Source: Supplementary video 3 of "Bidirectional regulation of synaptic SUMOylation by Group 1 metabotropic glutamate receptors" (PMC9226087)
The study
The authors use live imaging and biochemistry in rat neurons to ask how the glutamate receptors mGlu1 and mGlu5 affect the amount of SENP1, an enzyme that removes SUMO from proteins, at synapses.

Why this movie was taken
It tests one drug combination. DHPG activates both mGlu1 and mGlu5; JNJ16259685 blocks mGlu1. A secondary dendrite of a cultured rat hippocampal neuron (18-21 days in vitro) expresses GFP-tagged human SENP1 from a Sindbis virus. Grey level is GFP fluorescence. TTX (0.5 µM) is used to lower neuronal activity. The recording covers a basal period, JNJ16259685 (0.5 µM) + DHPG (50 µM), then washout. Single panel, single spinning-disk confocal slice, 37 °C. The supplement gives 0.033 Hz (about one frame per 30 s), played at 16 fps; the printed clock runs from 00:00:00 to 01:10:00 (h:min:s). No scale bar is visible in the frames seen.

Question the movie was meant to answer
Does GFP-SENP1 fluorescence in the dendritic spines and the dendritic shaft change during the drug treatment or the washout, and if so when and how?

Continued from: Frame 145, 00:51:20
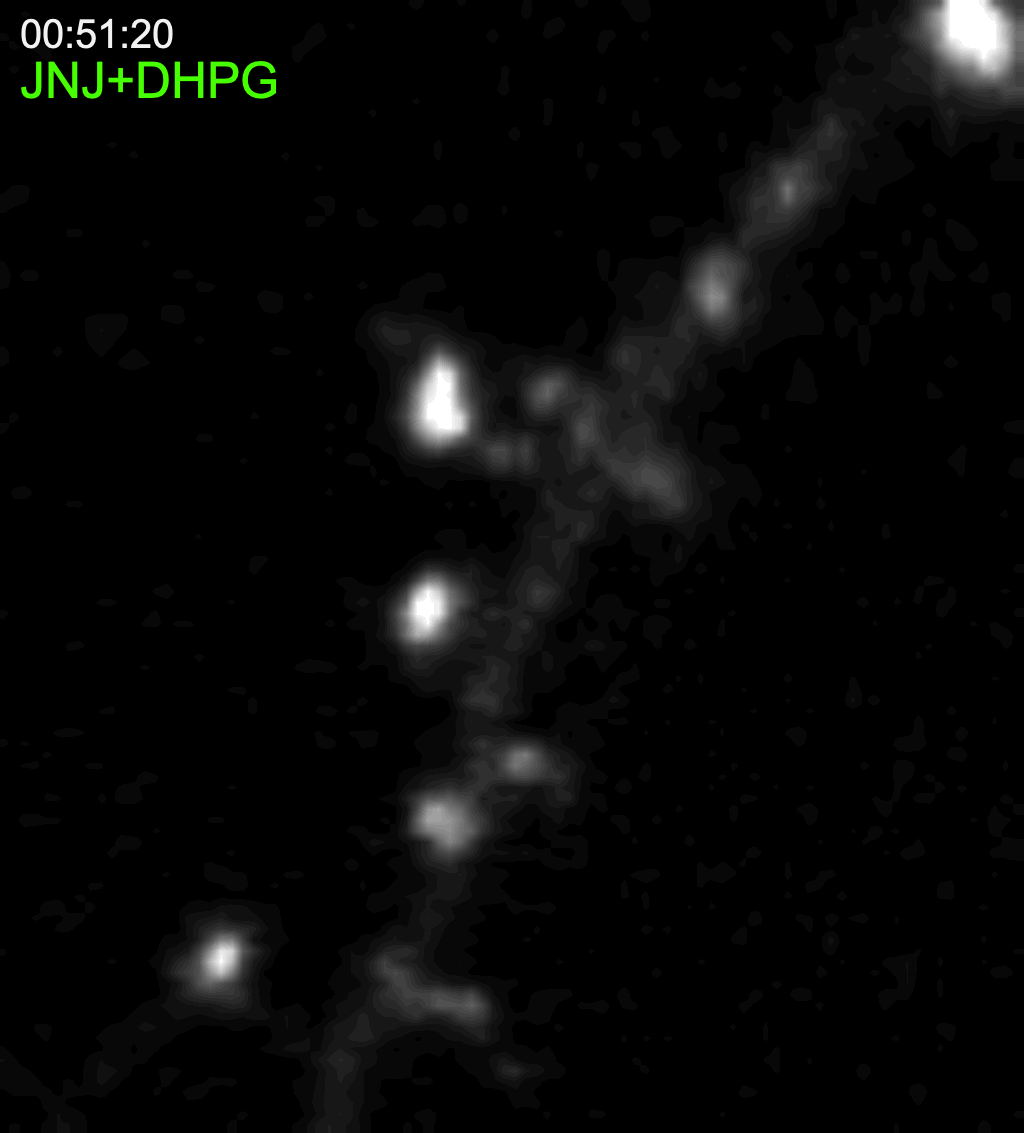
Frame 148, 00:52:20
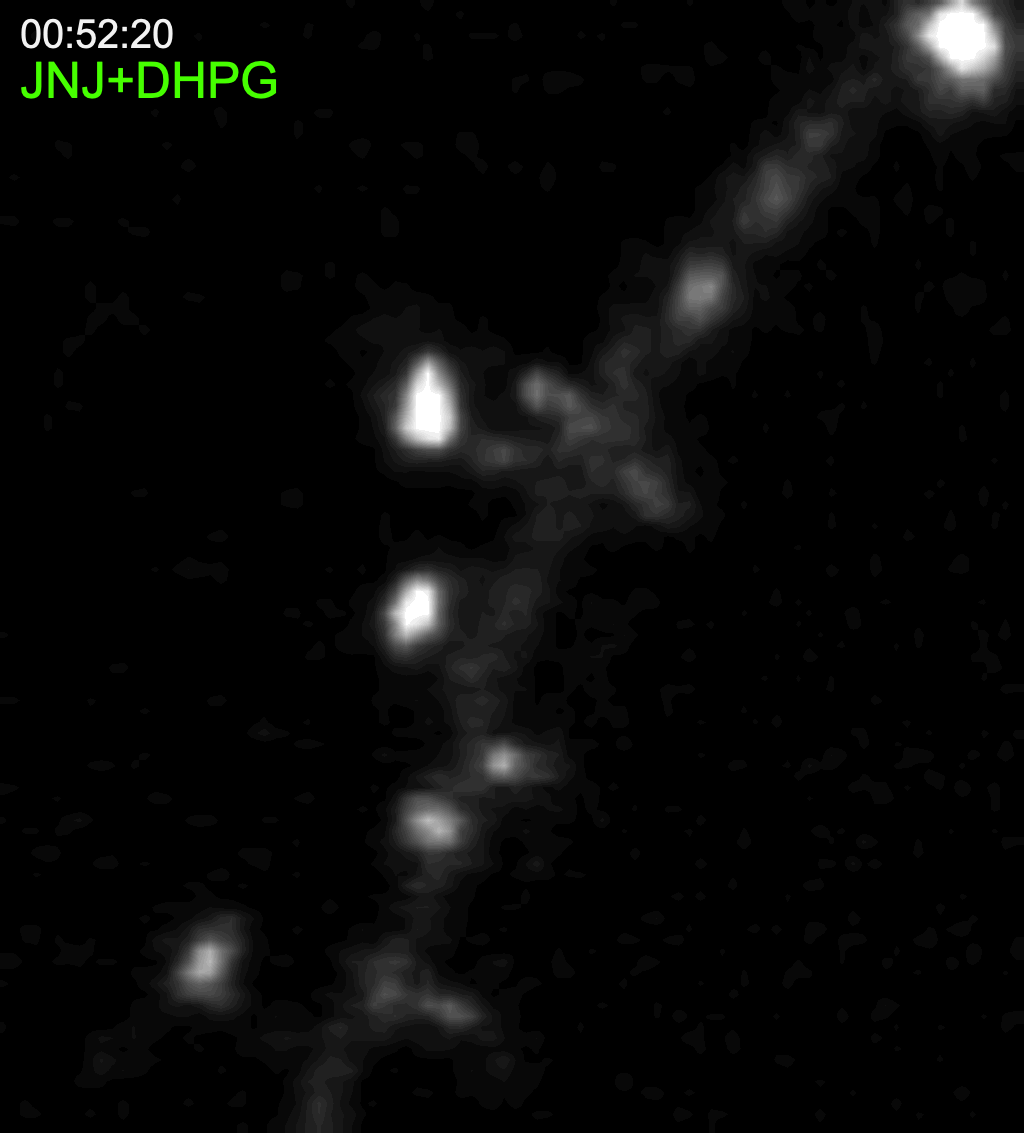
The spines and shaft show no clear net gain or loss of GFP-SENP1 over this minute, about 42 minutes into mGlu5-biased stimulation. The isolated head farther down loses its tight core within 20 seconds and stays broader and dimmer, while the small spine at the lower shaft sharpens. The second head's core looks slightly fuller, but within its earlier range. Spines on one dendrite changing in opposite directions suggests small tilts or focus changes rather than a shared shift in SENP1 retention.

The small spine near the long-necked head is now joined to the shaft by a nearly continuous band of signal. This strengthens the view that its earlier separation came from a neck lying out of focus, and it shows that some enzyme occupies the route through which this spine could exchange with the shaft. The head does not brighten clearly as the link appears, so there is no evidence of a pulse entering it.

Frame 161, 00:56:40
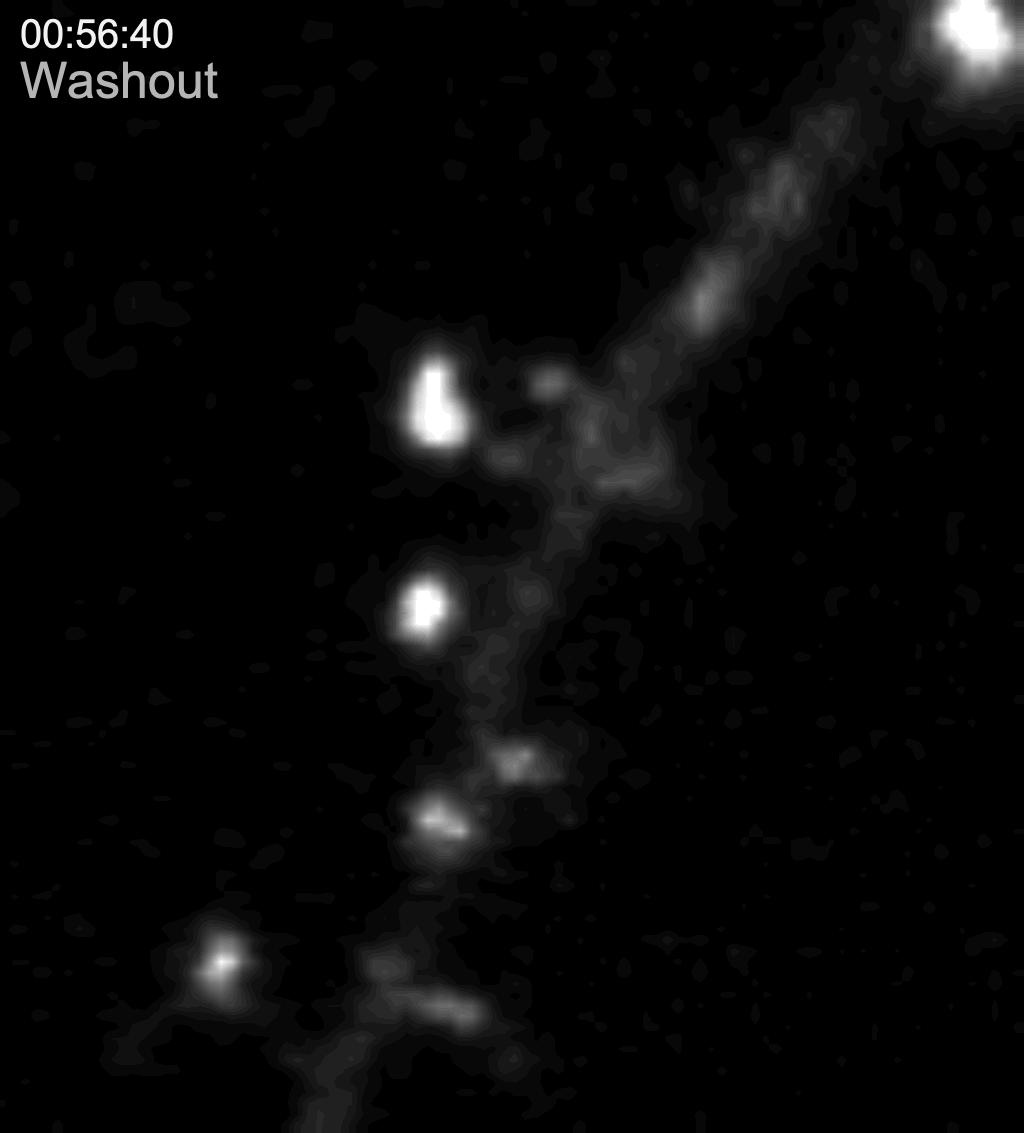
The spines keep their GFP-SENP1 as washout begins, marked from 55:20 after about 45 minutes of mGlu5-biased stimulation. The near-saturated head reaches its largest bright area of the recording so far over these last minutes of drug, roughly a third larger than at about 40 minutes, so it was still gaining signal or coming better into focus. The second large head dims at 55:20, and the near-saturated and isolated heads dip with it, but all are bright again by 56:40. A shared, brief dip points to focus rather than enzyme loss. The shaft is slightly brighter in the first minute or so of washout, too little and too early to show enzyme leaving the spines.

Less than two minutes of washout is a weak test. DHPG may still be clearing, and even after the receptor falls silent, Gq-driven kinase signalling and any extra SENP1 binding could take minutes to reverse. JNJ16259685 may also leave mGlu1 more slowly than DHPG leaves mGlu5, so the two receptors need not return to baseline together.

The small spine near the long-necked head again appears separate from the shaft, and the protrusion across the shaft turns diffuse during the last minutes of drug. Both changes resemble earlier focus-related fluctuations.

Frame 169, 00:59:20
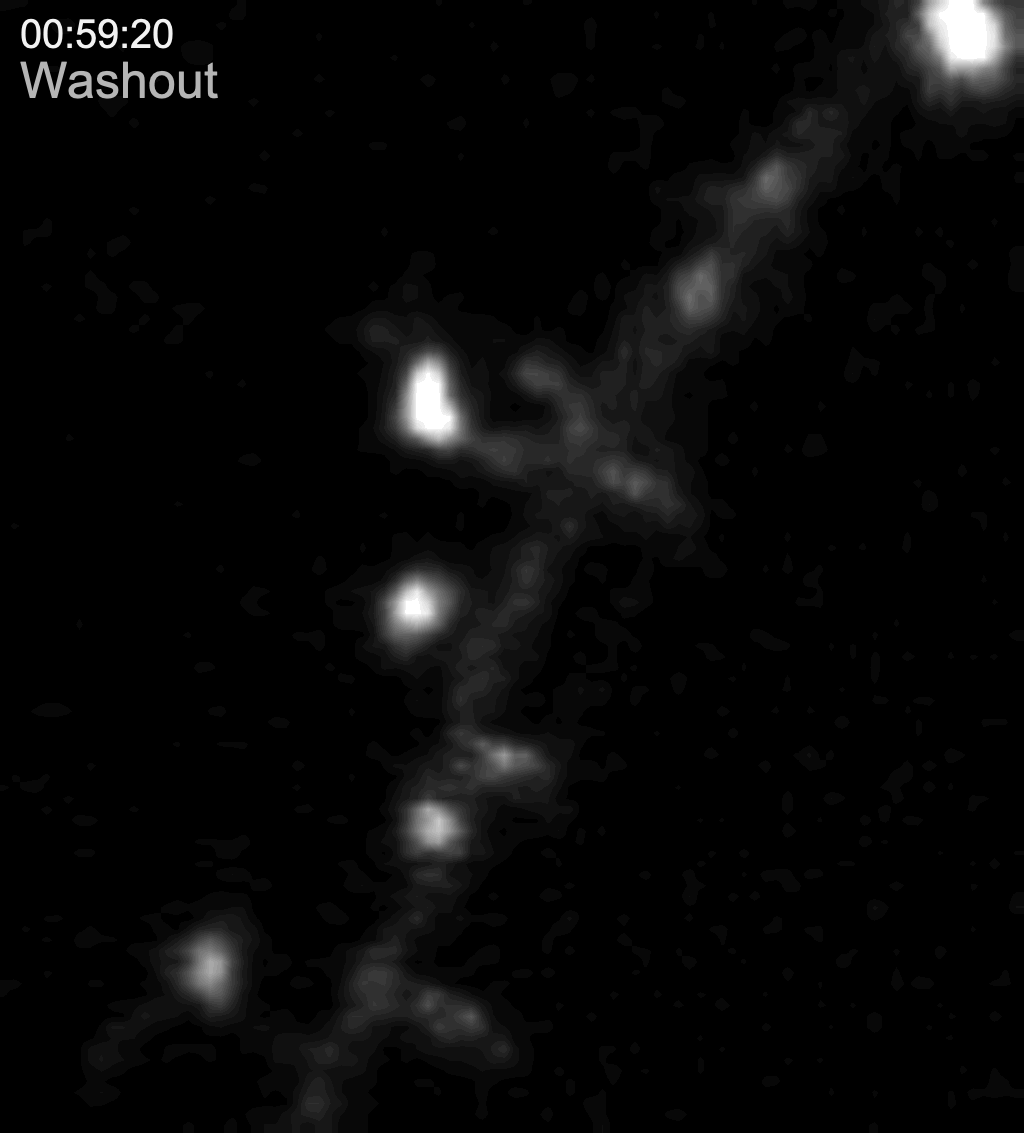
The spines still hold most of their GFP-SENP1 at least four minutes into washout, so there is no rapid release as DHPG is removed. The second large head stays bright through 59:00 and ends with a slightly smaller, softer core; a dip in one frame is not yet a loss, since it recovered from a similar one at 55:20. The near-saturated head stays bright, and the shaft remains dim and patchy, without the broad gain expected if many spines were emptying into it. If mGlu5 had slowed exit, the added retention either reverses slowly or was too small to detect.

The head beside the lower shaft becomes rounder without clear filling. The small spine near the long-necked head appears joined to the shaft at 58:00, separate again, then joined at the end, while the large head's neck also becomes continuous. Necks reappearing together without brighter heads suggests a better focal plane rather than a burst of enzyme traffic.

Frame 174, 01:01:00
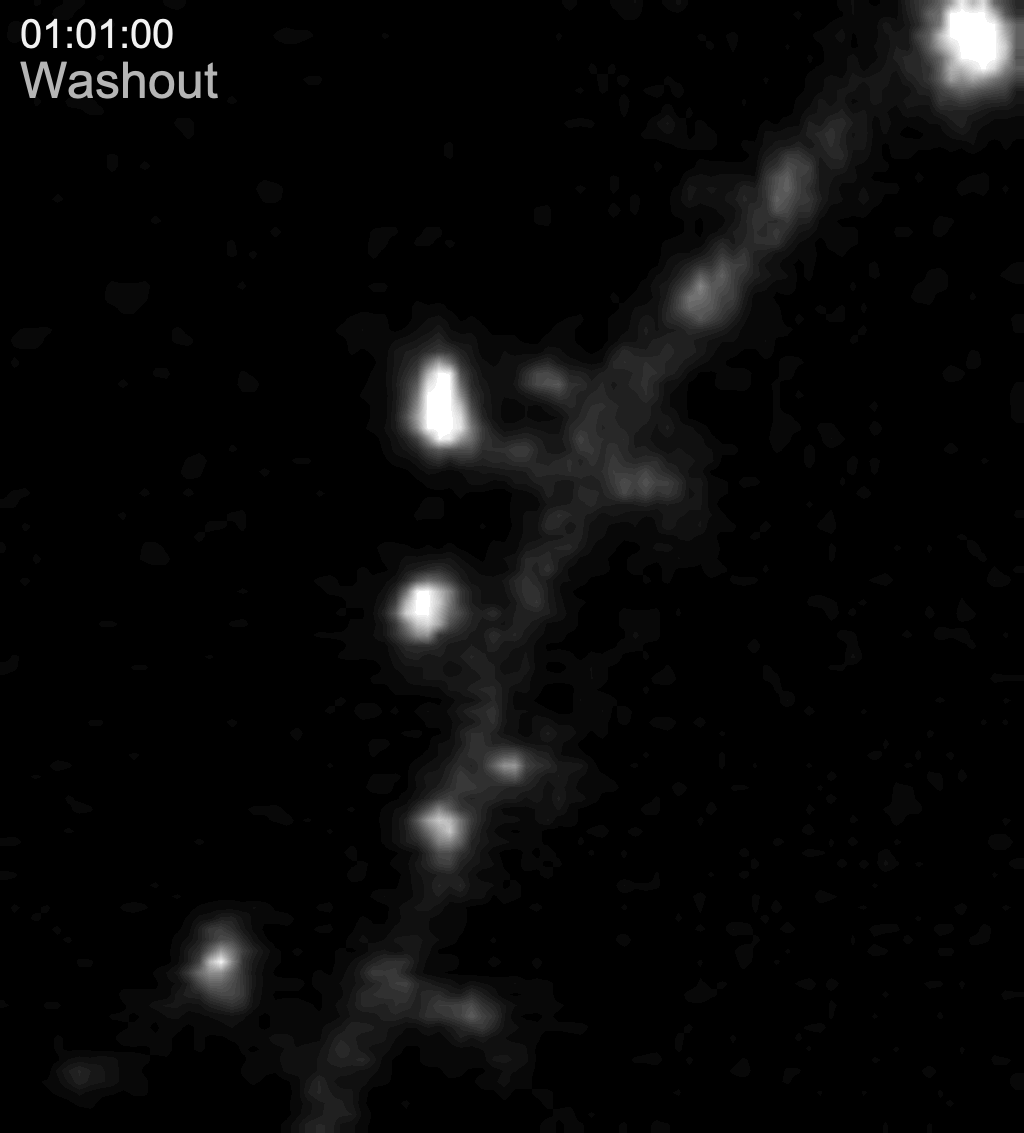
The spines still retain their GFP-SENP1 about six minutes into washout, with no shared decline. The second large head regains a full, bright core within 20 seconds and keeps it, so the softening at the end of the last interval was not the start of enzyme loss. The near-saturated head stays bright, and the shaft remains patchy without a sustained gain. Release triggered by falling mGlu5 activity would have to be slower than this, or too small to see; stable spines also fit the possibility that the drug added little SENP1 to begin with.

The small spine at the lower shaft narrows from a broad streak to a point only at the end, while its core stays about as bright, so it keeps the signal it built up during the drug. It has sharpened and broadened like this before, so a small tilt or focus change is the likely cause. The small spine near the long-necked head is joined to the shaft at 01:00:40, then appears detached as its neck fades, another reversible change without a clear change in the head's signal.

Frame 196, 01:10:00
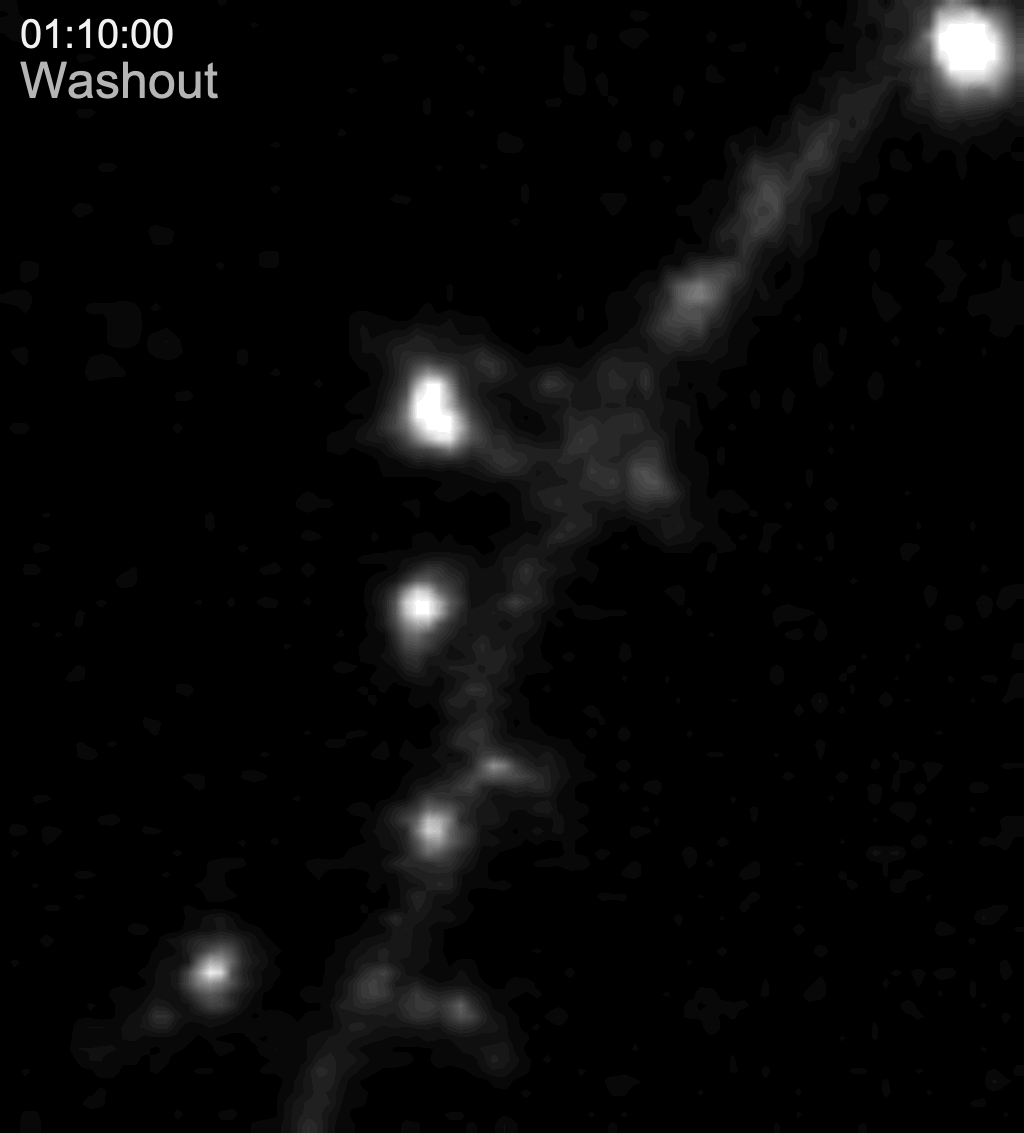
The large spines retain most of their GFP-SENP1 to the end of the recording, about 15 minutes into washout, but several smaller signals decline. The small spine at the lower shaft loses about a quarter of its core signal and ends as a thin streak reaching the shaft, giving back a good part of the gain it built up during the drug. The second large head fades by about a tenth overall while its tail returns; the near-saturated head does not fall measurably. The isolated head farther down dims at 01:02:20 but recovers.

The shaft does not refill; it dims by about a tenth. Enzyme released by the spines into this stretch should have raised it, so the decline could reflect focus drift or bleaching as well as SENP1 leaving spines and spreading along the dendrite. A slow reversal of an mGlu5 effect remains possible for the small spine.

The protrusion across the shaft from the long-necked head is nearly square to the dendrite at first and slants along it again after about 01:04, a position it held earlier, so this is reversible motility or tilt. The small spine near the long-necked head, dimming gradually for much of the recording, drops to a faint point in the last minute or so, too recent to call enzyme loss.

Overall, gains began before the drugs and continued unevenly during them, and washout brought only a partial, uneven decline. One dendrite cannot tell a modest mGlu5 effect from continuing drift.

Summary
This neuron's spines hold more GFP-SENP1 per area than the neighbouring shaft. A freely diffusing protein would not be expected to do this, so the spine heads probably retain the enzyme through binding, while it exchanges with the shaft through the necks. Because SENP1 removes SUMO, the amount held helps set the local SUMO balance.

Several heads brightened before JNJ16259685 + DHPG (marked from 10:00), while the shaft dimmed. Through 45 minutes of mGlu5-biased stimulation the gains continued, more slowly and unevenly. The small spine at the lower shaft roughly doubled at its core by about 42 minutes, the isolated head gained about a third, and the two large heads widened again after about 45 minutes. The head beside the lower shaft did not gain, and the small spine near the long-necked head dimmed. The middle shaft fell by more than a third in all, mostly by about 24 minutes. Washout, marked from 55:20, brought a partial decline in the small lower spine and the second large head, while the largest head and most spine signal stayed high.

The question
The movie answers this partly. Compared with the last minutes before drug, spine signal is higher in four of the six followed heads by the end of treatment (about 00:53 to 00:55): roughly 30% in the long-necked head, the isolated head and the small lower spine, and nearly 20% in the second head. The true rise in the brightest head is larger than it looks, because its core is saturated. The shaft is dimmer at 00:25:20 than at 00:09:30, then stays roughly level. By 01:10:00 the small lower spine has lost about a quarter of its core signal and the second head about a tenth, without refilling the shaft.

This direction fits reports that mGlu5 stimulation slows SENP1 exit and lets it accumulate at postsynaptic sites (reviewed in PMC7693135), but it does not prove it here. Heads rose and the shaft fell before the drug; the upper shaft hardly dimmed, so the shaft loss is local and could include focus. In the paper's recording with JNJ16259685 alone, some heads also brighten strongly, two by 1.6-fold or more, while most of the shaft stays nearly level. One dendrite in one slice therefore cannot assign the gain to mGlu5. Unsaturated measurements across many spines are needed.

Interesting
1. Spines on one dendrite diverge: four heads gained during treatment, the head beside the lower shaft did not, and the small spine near the long-necked head lost signal. Spines may differ in SENP1 binding capacity. Confidence is moderate for the divergence and low for its cause, because focus could contribute. Test: z-stacks with a volume-filling red marker, with and without TTX and drugs, plus photobleaching recovery in each spine.

2. The second large head repeatedly showed a dimmer lobe or tail in the same place, still present at 01:10:00. The structure is probably real, but whether it is an irregular head, a neighbouring protrusion or unevenly held enzyme is unknown. Test: super-resolution imaging with membrane and postsynaptic density markers.

3. Two dim protrusions on the upper dendrite moved. One swung from square to the dendrite at about 25 minutes to a slant by about 36 minutes, levelled briefly near 01:01 and slanted again; the small spine near the long-necked head shifted back and forth. Confidence is moderate for movement and low for its cause, since tilt could mimic it. Test: volumetric imaging with an actin reporter, with and without mGlu5 block or actin inhibition.

